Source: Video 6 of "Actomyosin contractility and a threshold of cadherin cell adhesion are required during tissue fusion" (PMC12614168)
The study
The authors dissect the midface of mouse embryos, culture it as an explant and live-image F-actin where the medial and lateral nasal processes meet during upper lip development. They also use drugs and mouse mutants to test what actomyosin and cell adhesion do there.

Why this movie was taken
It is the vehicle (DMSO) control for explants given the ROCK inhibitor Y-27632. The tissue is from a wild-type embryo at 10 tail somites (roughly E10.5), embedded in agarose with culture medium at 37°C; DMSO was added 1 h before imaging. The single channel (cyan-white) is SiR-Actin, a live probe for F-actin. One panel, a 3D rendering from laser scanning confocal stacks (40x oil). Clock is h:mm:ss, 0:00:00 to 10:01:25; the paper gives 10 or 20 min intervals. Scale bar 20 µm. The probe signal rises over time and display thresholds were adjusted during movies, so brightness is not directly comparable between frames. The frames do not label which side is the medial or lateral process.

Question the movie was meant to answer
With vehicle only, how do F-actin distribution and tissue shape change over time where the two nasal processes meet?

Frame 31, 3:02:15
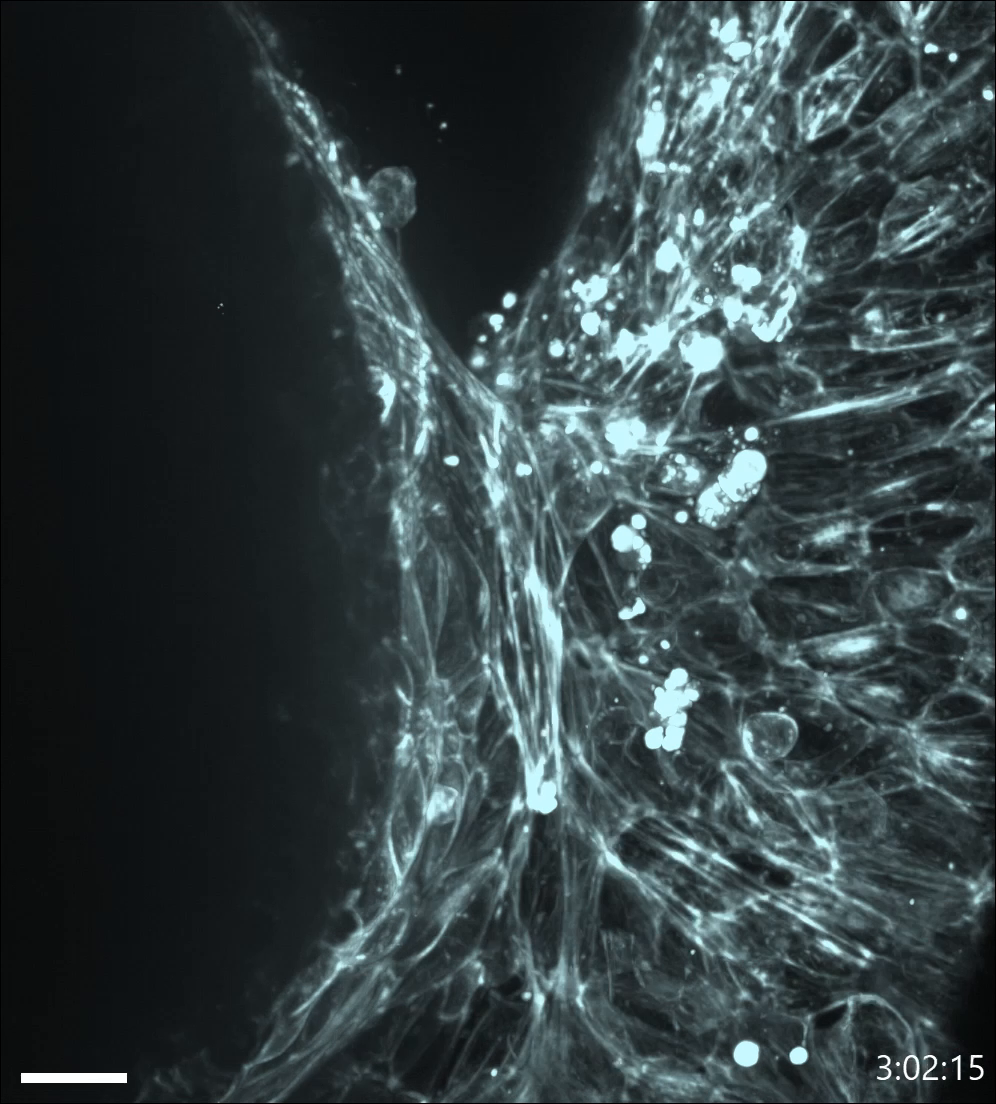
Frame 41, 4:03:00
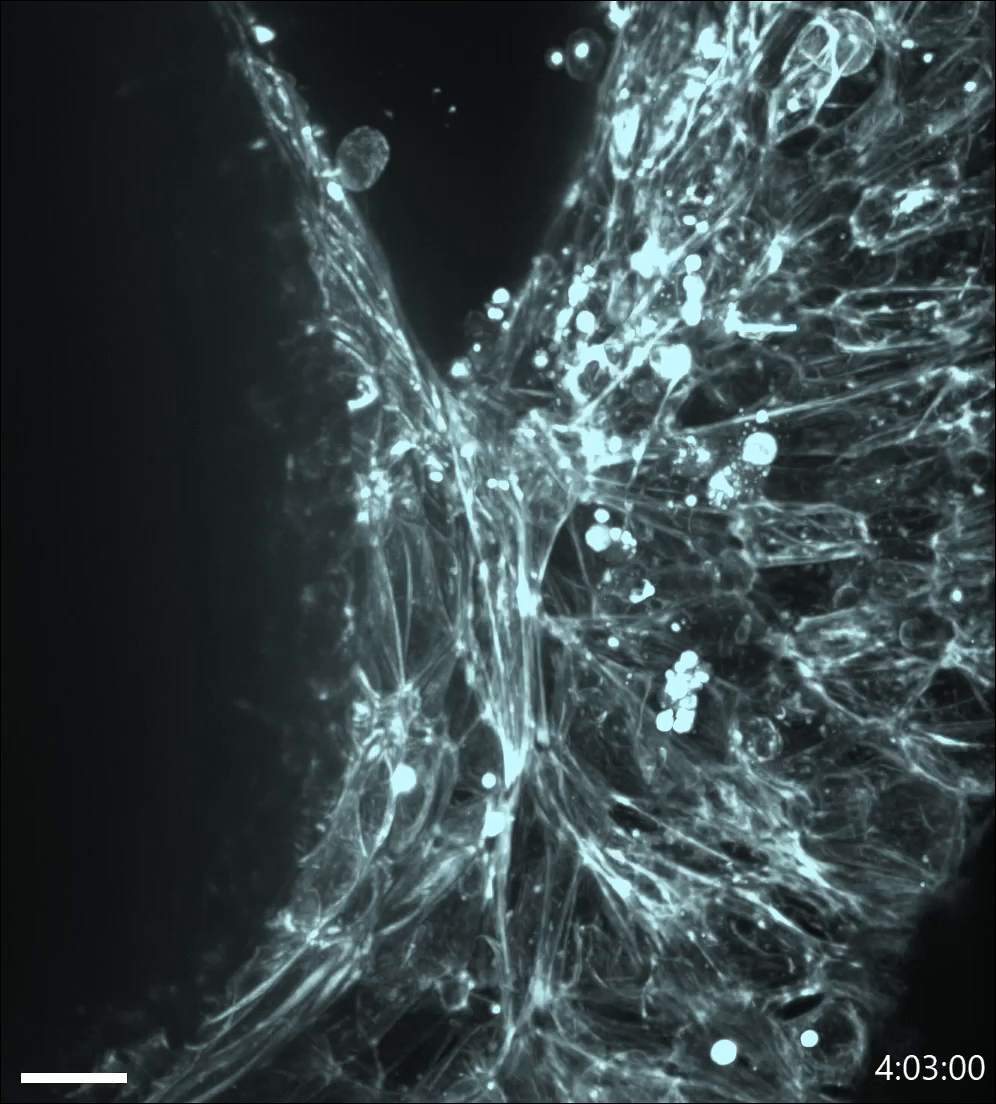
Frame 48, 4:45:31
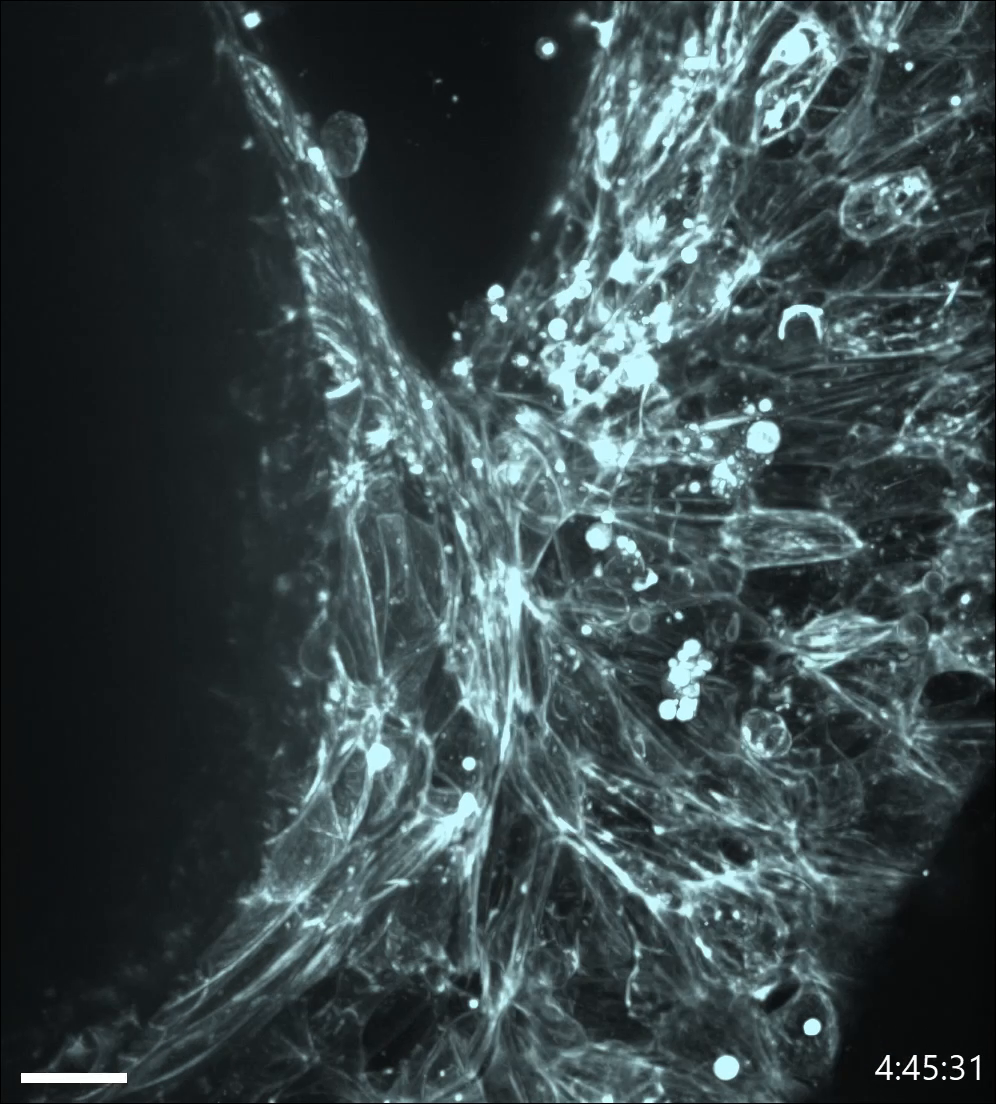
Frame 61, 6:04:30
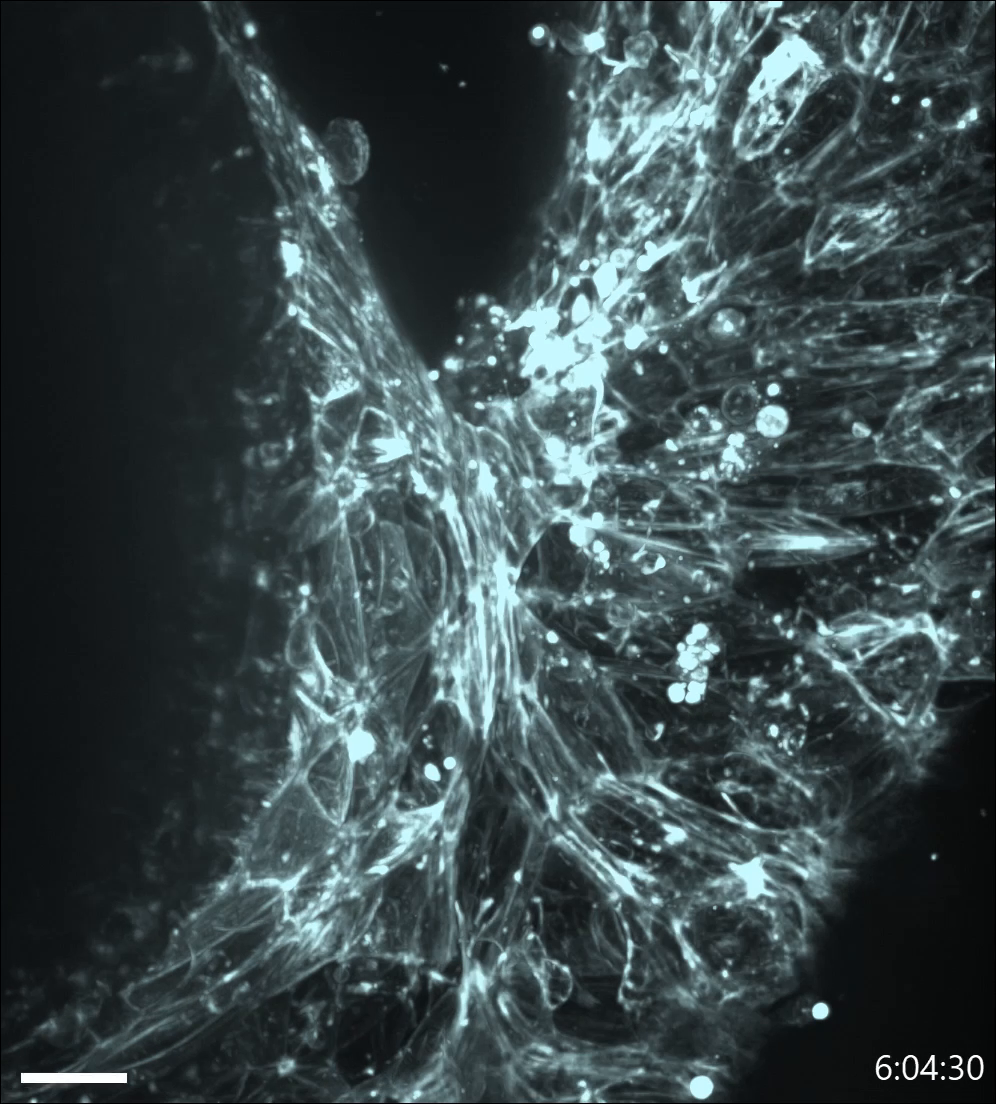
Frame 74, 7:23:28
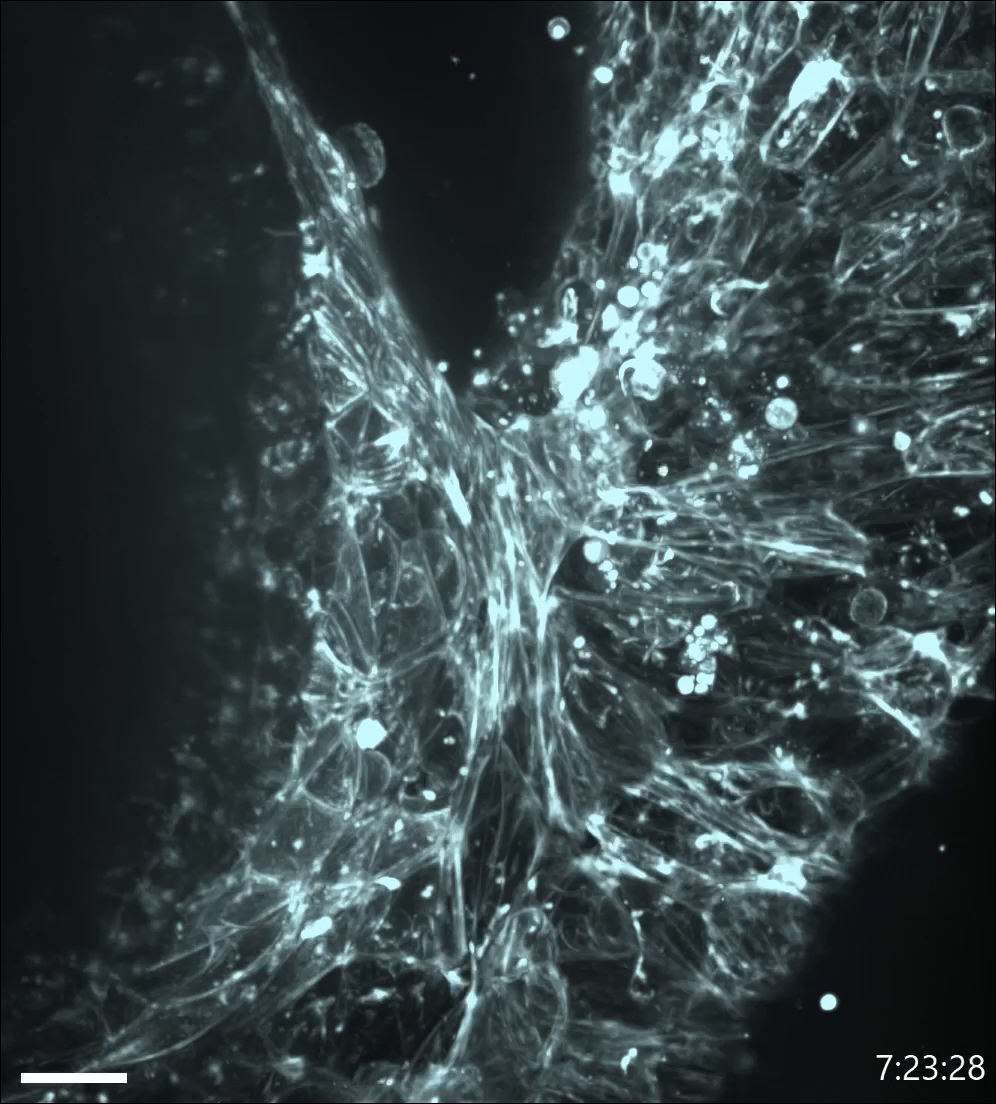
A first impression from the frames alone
The seam's cable array loses order and rebuilds while the junction stays joined. Seen: long parallel F-actin cables shorten and fray from about 4:00 to 5:20, then parallel cables again run through the same knot to the pinch by 6:04-7:05. The tissue does not visibly split at the seam during the disordered phase. Known: tensile epithelial cables turn over and can be rebuilt. Inference: the junction may be held by adhesion while cables are replaced, or it may alternate between a load-bearing and a rearranging state, perhaps on a scale of hours. The notch edge retreats in the same period, so the disorder could accompany a local loss of pull. Only one clear cycle is seen, and a change in imaged depth could mimic it.

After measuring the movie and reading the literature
Lip-seam actin cables fray, then partly realign
In one cultured mouse embryo face out of three control explants examined, the actin cables where two parts of the future upper lip join became shorter and less aligned for about an hour and then partly lined up again, with no visible split; why this happened was not tested.

In one of three control explants examined, the actin cables at the lip seam lose alignment and partly regain it. Two limits come first. The cause could not be tested, because there is one channel, no myosin or adhesion label and no single optical sections. And the one available test of cause, whether order and tissue separation change together from image to image, came out against it.

What is seen: F-actin builds into a band of long parallel cables over two to three hours. In a window locked to the bright knot, alignment falls from 0.75 at 3:02 to 0.52-0.53 at about 5:00-5:45, and is 0.69 at 7:05. Continuous ridges halve in length and lengthen again. A window fixed on the screen gives a deeper fall, 0.66 to 0.30 and back to 0.52, exaggerated because the seam slides. The fall survives changes of filter, clipping and box position, and sharpness is constant. The file has a new image only every 20 min, so the trough is three to five images.

What counts against a clean loss-and-rebuild cycle: a narrow strip along the bundle shows no dip and cable autocorrelation no clean cycle, though the strip was poorly placed; a central bundle persists by eye; new strands run down the lateral flank instead of to the old pinch. Order is as low again at 8:24 and at the end. The upper seam dips as well, and the medial side loses order throughout, while the lateral side, fan and notch edge stay steady during the fall.

The disorder overlaps a sideways shift: the medial limb and knot move left by roughly 10 µm and return, but the medial flank at seam level does not come back towards the lateral cluster. Order recovers before the knot-to-cluster distance does. I still favour remodelling during a displacement of the seam, at about 45%. Rolling or a changed rendered depth is nearly as likely: cables tilt and return, and more medial flank comes into view.

Neither of the two other ordered-seam controls repeats it clearly: V2 only declines and V4 gives a weak hint; the Y-27632 explant is never ordered. Fig. S1D shows this explant but steps over the trough centre, and the text read reports cable formation only. Turnover of F-actin in cable-bearing, fusing mouse epithelium is established. What is new is one modest instance in the lip seam. That adhesion holds the joint, or that the seam alternates between states, remains untested.

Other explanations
1. Tissue rolling or a change in rendered depth, so different cables or an oblique view are displayed (about 35%). For: landmarks slide sideways and back, cable angle tilts -7, -17, -8 degrees, more medial flank comes into view, and the medial side keeps losing order; only a threshold-adjusted rendering exists. Against: sharpness constant and lateral, fan and notch boxes steady, but these do not test depth at the seam. Not excluded.
2. Display, saturation or overlying debris (about 12%). For: saturation is slightly high at f54 and f61 (6-7%), and unmasked seam area falls from 0.94 to 0.81. Against: result survives masking, clipping and weight changes.
3. Intrinsic alternation between load-bearing and rearranging states (about 5%). For: second low at f84. Against: one clear cycle, none in V2.
4. Fixed-window drift alone (about 3%): explains roughly 40-50% of the fixed-box fall but not the knot-locked or best-window dip.

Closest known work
Nearest opened: PMC13754217 (opened, passages), mouse spinal zippering. Same: supracellular actomyosin cables joined by adherens junctions in a fusing mouse epithelium, with F-actin turnover required. Differs: spinal neuropore; no hour-scale loss and return of cable alignment in the passages read. Left as new: only that such a dip can be seen in one lip-seam explant.
PMC12614168 (source; opened): same movie; reports cable formation and dependence on contractility, not the dip.
PMC4510849 (opened, passages): ROCK-dependent actin turnover and actomyosin disassembly needed for spinal closure; neuroepithelium and inhibitors, no cable tracking in the passages read.
PMC12448320 (opened, passages): review; tension-guided myosin turnover in cables and pulsatile networks, examples read mostly from Drosophila.
PMC4388528 and PMC4714978 (abstract openings only): palate fusion by ROCK-dependent convergence and extrusion; mechanosensitive assembly of stress fibres in cultured cells.

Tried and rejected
Frame-level timing (only about 31 distinct images). First registration attempt failed on a software error. Fixed-box depth of the dip, exaggerated by drift. Automatic centreline and along-cable autocorrelation: jumped between cables and gave no clean dip. General focus, brightness or saturation change. Separation as the cause of disorder: image-to-image changes unrelated, and order recovers before the distance does. A full return of the medial process: mid-flank distance does not recover. V2, V4, V7 boxes were fixed and untracked, so only a rough comparison; no calls were left to track them. Positive control: the same measure follows the visible early assembly, 0.18 (f1) to 0.66 (f21).

